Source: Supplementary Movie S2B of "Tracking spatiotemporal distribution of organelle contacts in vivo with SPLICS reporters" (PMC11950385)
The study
The authors use SPLICS, split-GFP sensors that fluoresce where two organelles lie close together, to follow several kinds of organelle contact in zebrafish neurons, Drosophila wing neurons and mouse motor neuron-like cells.

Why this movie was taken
It belongs to the live-imaging series in sensory neurons of the wing of 2-day-old adult flies, anaesthetised and immobilised under a coverglass. The file name gives only "S2B"; by the panel order of the matching figure, it should show the short-range lysosome-mitochondria reporter (UAS-SPLICS-P2A LY-MT, inserted at attP40), filmed in the nerve at the wing margin. Green is the reconstituted GFP signal; puncta are read as contact sites. Single panel, raw spinning disk images, no second marker. The methods give 0.5 frames per second (one frame every 2 s) for 1-2 min; this file has 31 frames. No clock or scale bar is printed.

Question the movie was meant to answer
How do the labelled contact sites behave over time in these neurons, and do any change position?

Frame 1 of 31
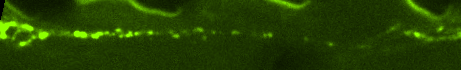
Sensory neurons along the fly's wing margin send axons through a shared nerve toward the thorax, carrying mitochondria and lysosomes along microtubules, driven by kinesin and dynein. Where the two organelles meet, they can exchange lipids, ions and metabolites; in cultured mammalian cells, Rab7 on the lysosome and Fis1-recruited TBC1D15 on the mitochondrion regulate how long they stay together. The reporter, presumably the short-range lysosome-mitochondria SPLICS, puts one GFP fragment on each organelle, so fluorescence returns only where the membranes lie very close, about 4 nm apart by design (PMC10876553). Because reassembled split GFP is very stable, a spot shows where a contact formed and may itself help hold it, so its lifetime is not a direct readout of natural tethering.

At the start, the neurons already hold many contacts, strung in single file along the narrow nerve: large, partly merged puncta nearer one end, then smaller, sparser ones. At that end, intense signal surrounds two dark areas, probably nuclei or other contact-free regions of cell bodies. The smooth arcs along the margin are probably autofluorescent cuticle or bristle bases, not contacts. One frame cannot separate anchored from travelling contacts; the following frames will test whether any joined organelle pairs move along the axons.

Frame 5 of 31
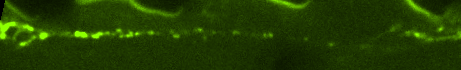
Over these roughly 8 s the joined organelles stay parked. Along the nerve, the large clusters near the cell bodies, the paired puncta farther out and the isolated faint ones keep their order and spacing, and none clearly travels along the axons. In other wing-nerve imaging, motor-driven mitochondria typically cover a few tenths of a micrometre per second, so steady transport should have shifted a punctum by several micrometres. These pairs are therefore probably in the stationary pool, with motors disengaged or balanced, or with one organelle docked and holding its partner.

In the cell bodies, contacts still surround the same two dark areas, which fits stable organelle-free regions such as nuclei. The bright patches there look slightly smaller and the puncta a little dimmer, but without relocating. Bleaching or slight defocus explains this more simply than contacts separating, especially given how stable reassembled split GFP is. Eight seconds is too short to rule out pauses between runs.

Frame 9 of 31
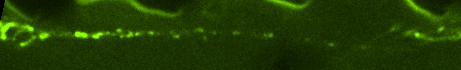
The joined organelles stay parked for another 8 s, so the axons have now held the same string of contacts for about 16 s. The large clusters near the cell bodies and the pair farther out keep their spacing, and none sets off in either direction. Docking or crowding in these thin axons is possible, but so few seconds cannot separate it from ordinary waiting. In wing nerves of anaesthetised 2-day-old flies, only about 16% of mitochondria were transported during 3 min of filming (PMC4732301). A set of contacts this small could therefore contain no runner by chance, and anaesthesia alone need not stop traffic.

Contacts all along the nerve dim together for one frame and partly recover 2 s later, which points to a brief focus shift rather than simultaneous separation. The faint solitary contact just beyond the pair loses about a third of its signal while its neighbour does not, yet it stays above background and shifts by less than its own width. That too fits a small focus change, given how stable reassembled split GFP is. In the cell bodies, contacts dim gradually in place around the dark areas, which favours bleaching over remodelling.

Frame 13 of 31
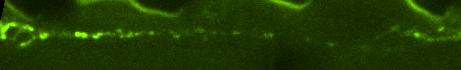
The axons still hold their joined organelles in place, now for about 24 s. From the large clusters near the cell bodies to the pair farther out, the contacts keep their order and spacing, and none runs along the nerve or slips past a neighbour. Slow drift shared by all contacts would not count as transport, and even that is minimal here. A stationary pool, docked, crowded or simply between runs, remains the best reading.

The faint solitary contact beyond that pair stays detectable at the same place throughout, with no more than small fluctuations in brightness. That gives no sign that its two organelles separate.

In the cell bodies, the contacts keep outlining the same two dark areas, with a thin signal-bearing strip between them. This is probably cytoplasm squeezed between two nuclei, perhaps of neighbouring neurons. The thick patch alongside thins slightly without relocating, consistent with continued bleaching.

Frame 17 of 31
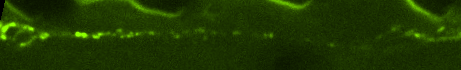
The axons keep their bright joined organelles in place, now for about 32 s. The large clusters, the pair farther out and the brighter solitary contact beyond it show no progressive movement. The two members of the pair change in relative brightness but keep their spacing, which fits noise or focus flicker better than contacts forming and separating.

The first local change along a neurite is much fainter. On the thin thread that crosses the sparse stretch toward a second group of contacts, signal has gathered over this interval into a short weak punctum, clearest now. GFP matures too slowly for this to be a newly joined pair, so an already fluorescent contact has probably moved into this spot or into focus. The second group itself stays put while its brightest punctum dims. It may belong to the next sensory neuron, since these neurons repeat along the margin, but the signal cannot show where one cell ends.

In the cell bodies, the thick patch beside one presumed nucleus now resolves into an upper arc and a rounded punctum below it, as the link between them thins without breaking. Neither part moves away, so dimming or a small focus shift that reveals neighbouring contact clusters is likelier than an organelle splitting.

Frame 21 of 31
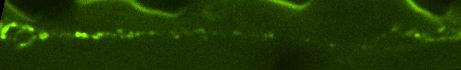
One faint contact on the thread near the second group appears to shift along its neurite, while every bright joined pair stays where it was at 40 s. The weak punctum seen last time gives way within about 8 s to signal displaced toward the second group by nearly the spacing of the pair farther out. Around 38 s, two weak spots are visible on the thread, so this could be a short local movement or two neighbouring contacts passing in and out of focus. The contacts on either side of it do not shift with it, which argues against drift of the whole neurite. In cultured hippocampal neurons, small faint ER-mitochondria SPLICS spots were also the dynamic ones while larger spots stayed stable (PMC7699637).

In the cell bodies, the link between the arc and the punctum below it recovers, beginning within one 2 s frame, while both ends stay put. Steady bleaching cannot explain a link that returns, so small focus shifts or slight jostling of crowded organelles are likelier. Fusion or a newly formed contact is not needed, and GFP would mature too slowly to light up a new contact in 2 s.

The bright contacts thus seem confined to fixed neighbourhoods. This does not show whether lysosomes or mitochondria without the reporter signal are moving past them.

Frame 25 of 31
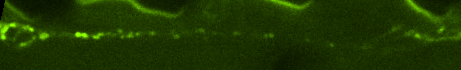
The bright joined organelles have now stayed put for about 48 s. The large clusters, the pair farther out, the brighter solitary contact and the second group all keep their places, with only flicker in brightness. In other wing-nerve work, mitochondrial transport peaks very early in adult life, so the age of this 2-day-old fly is unlikely to explain the stillness (PMC4732301). Most axonal mitochondria are nonetheless parked at any one time, and contacts with lysosomes may be enriched in that pool: in cultured human neurons, both organelles move less while in contact (PMC7985376). The reporter may also help hold them there.

On the thread that crosses the sparse stretch, the weak displaced signal spreads out and no longer forms a clear punctum. The contact does not visibly run on into the second group, so what showed was at most a short local shift. The thread is probably a thin neurite with few contacts, so scarce puncta there need not mean the nerve is interrupted.

In the cell bodies, the link between the arc and its neighbouring punctum thickens and then narrows again while both ends stay put, supporting focus shifts or local jostling over fusion or splitting.

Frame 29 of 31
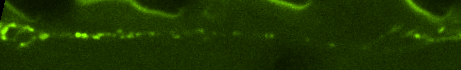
The neurons keep their bright joined organelles in place to about 56 s, close to the end of the movie. The large clusters, the pair farther out and the second group hold their positions, and no resolvable contact makes a sustained run. The faint contact beyond the pair is still detectable at its old site. On the thread near the second group, a weak punctum is distinct again, between the two places where signal gathered earlier. That fits a faint contact wandering back and forth over a short stretch, although neighbouring contacts flickering through focus could look the same.

In the cell bodies, the arc and the punctum below it remain connected by a link of varying strength. On the far presumed nucleus's lower rim, a broad patch alternates between elongated and rounder while its position barely changes. Organelles there may be jostling or tilting through focus; this is not transport.

Reassembly of split GFP takes too long to report brief encounters well (PMC5988678), so this movie mainly follows contacts formed before filming. Contacts still forming, or lasting too briefly to become fluorescent, would be missed.

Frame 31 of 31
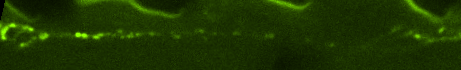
The neurons end the movie with their bright joined organelles where they began: over about 60 s, no resolvable contact makes a directed run along the axons. In these last 4 s, the two members of the pair farther out partly blur together and the solitary contacts beyond dim slightly, all without moving, which fits slight defocus and bleaching better than contacts merging or separating. The weak punctum on the thread fades too, leaving a short local shift as the only sign of movement along a neurite.

On the far presumed nucleus's lower rim, the patch stretches into a tail and then looks rounder again within two frames, so its shape flickers reversibly and lasting organelle rearrangement is not needed to explain it.

For the question asked, the larger labelled contacts in this nerve behave as a positionally stable population, docked, crowded or held by the reporter. Their stillness for one minute is not by itself unusual, since only about one in six wing-nerve mitochondria was transported during 3 min at this age (PMC4732301). Those flies were also anaesthetised, so anaesthesia alone is a weak explanation. Without separate lysosome and mitochondrion markers, the movie cannot show whether contact itself stops transport.

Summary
Sensory neurons of the fly wing margin move mitochondria and lysosomes along axonal microtubules with kinesin and dynein. The SPLICS reporter, presumably for short-range lysosome-mitochondria contacts, regains GFP fluorescence where the two membranes lie about 4 nm apart (PMC10876553). At 0 s the neurons already hold many contacts: a dense group around two dark, probably nuclear areas, large clusters in the adjoining nerve, smaller ones farther out, and a second group beyond a sparse stretch. From 0 to 60 s the bright contacts keep their order and spacing, and none makes a directed run. Signal along the nerve falls by about half in place, more than the cuticle dims, most simply by bleaching; as it falls, the large cluster next along the nerve resolves into two neighbouring puncta. The faint solitary contact stays detectable throughout and loses signal in step with its brighter neighbour. A link between cell-body contacts weakens by 32 s and is back by 40 s, favouring focus shifts or local jostling over separation. The one apparent displacement is faint: on a thin neurite near the second group, a weak punctum gathers by 32 s, signal lies nearer that group at 40 s, and a punctum is seen between the two places near 56 s.

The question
Partly answered. The resolvable bright contacts persist and do not change position along the axons: frames 1, 9, 17, 25 and 31 show the same clusters, pair and second group at the same sites. Frames 17, 21 and 29 show the faint thread signal at slightly different places, by less than the spacing of the pair; a short local movement is possible, but neighbouring contacts flickering through focus could look alike. Frames 17 and 21 show the cell-body link weakening and returning, and in frame 31 the pair partly blurs without moving. A companion movie of this wing series shows a small punctum moving back and forth beside a cell body, so local motion can be seen under these conditions. The movie cannot measure natural contact lifetime, because reassembled split GFP is stable and takes time to form, and in human neurons axonal lysosome-mitochondria contacts last about 110 s on average (PMC7985376), longer than this film. It also cannot exclude rare transport: about 16% of wing-nerve mitochondria were transported in 3 min at this age (PMC4732301).

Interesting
First, contacts become smaller and sparser away from the labelled cell bodies. Organelle supply may fall with distance, or more reporter may remain near the soma. The gradient is clear here; its cause is uncertain. Separate mitochondrial and lysosomal markers would allow contacts to be counted per organelle.

Second, bright contacts stay parked while the only candidate mover is faint. In cultured hippocampal neurons, small ER-mitochondria SPLICS spots were likewise dynamic and large ones stable (PMC7699637). Contact might favour docking, stationary organelles might meet more often, or the reporter might glue them together. I am confident of the stillness, not of its cause, and only moderately sure that the faint contact moves. Tracking all mitochondria and lysosomes with and without SPLICS, over longer periods and with a known motile cargo as control, would separate these.

Third, contacts outline two dark areas in the cell-body region. These are probably nuclei, with contacts crowded into thin surrounding cytoplasm; I am moderately sure. A nuclear marker and a three-dimensional stack would test this, and a membrane marker would show whether they belong to one neuron or two.

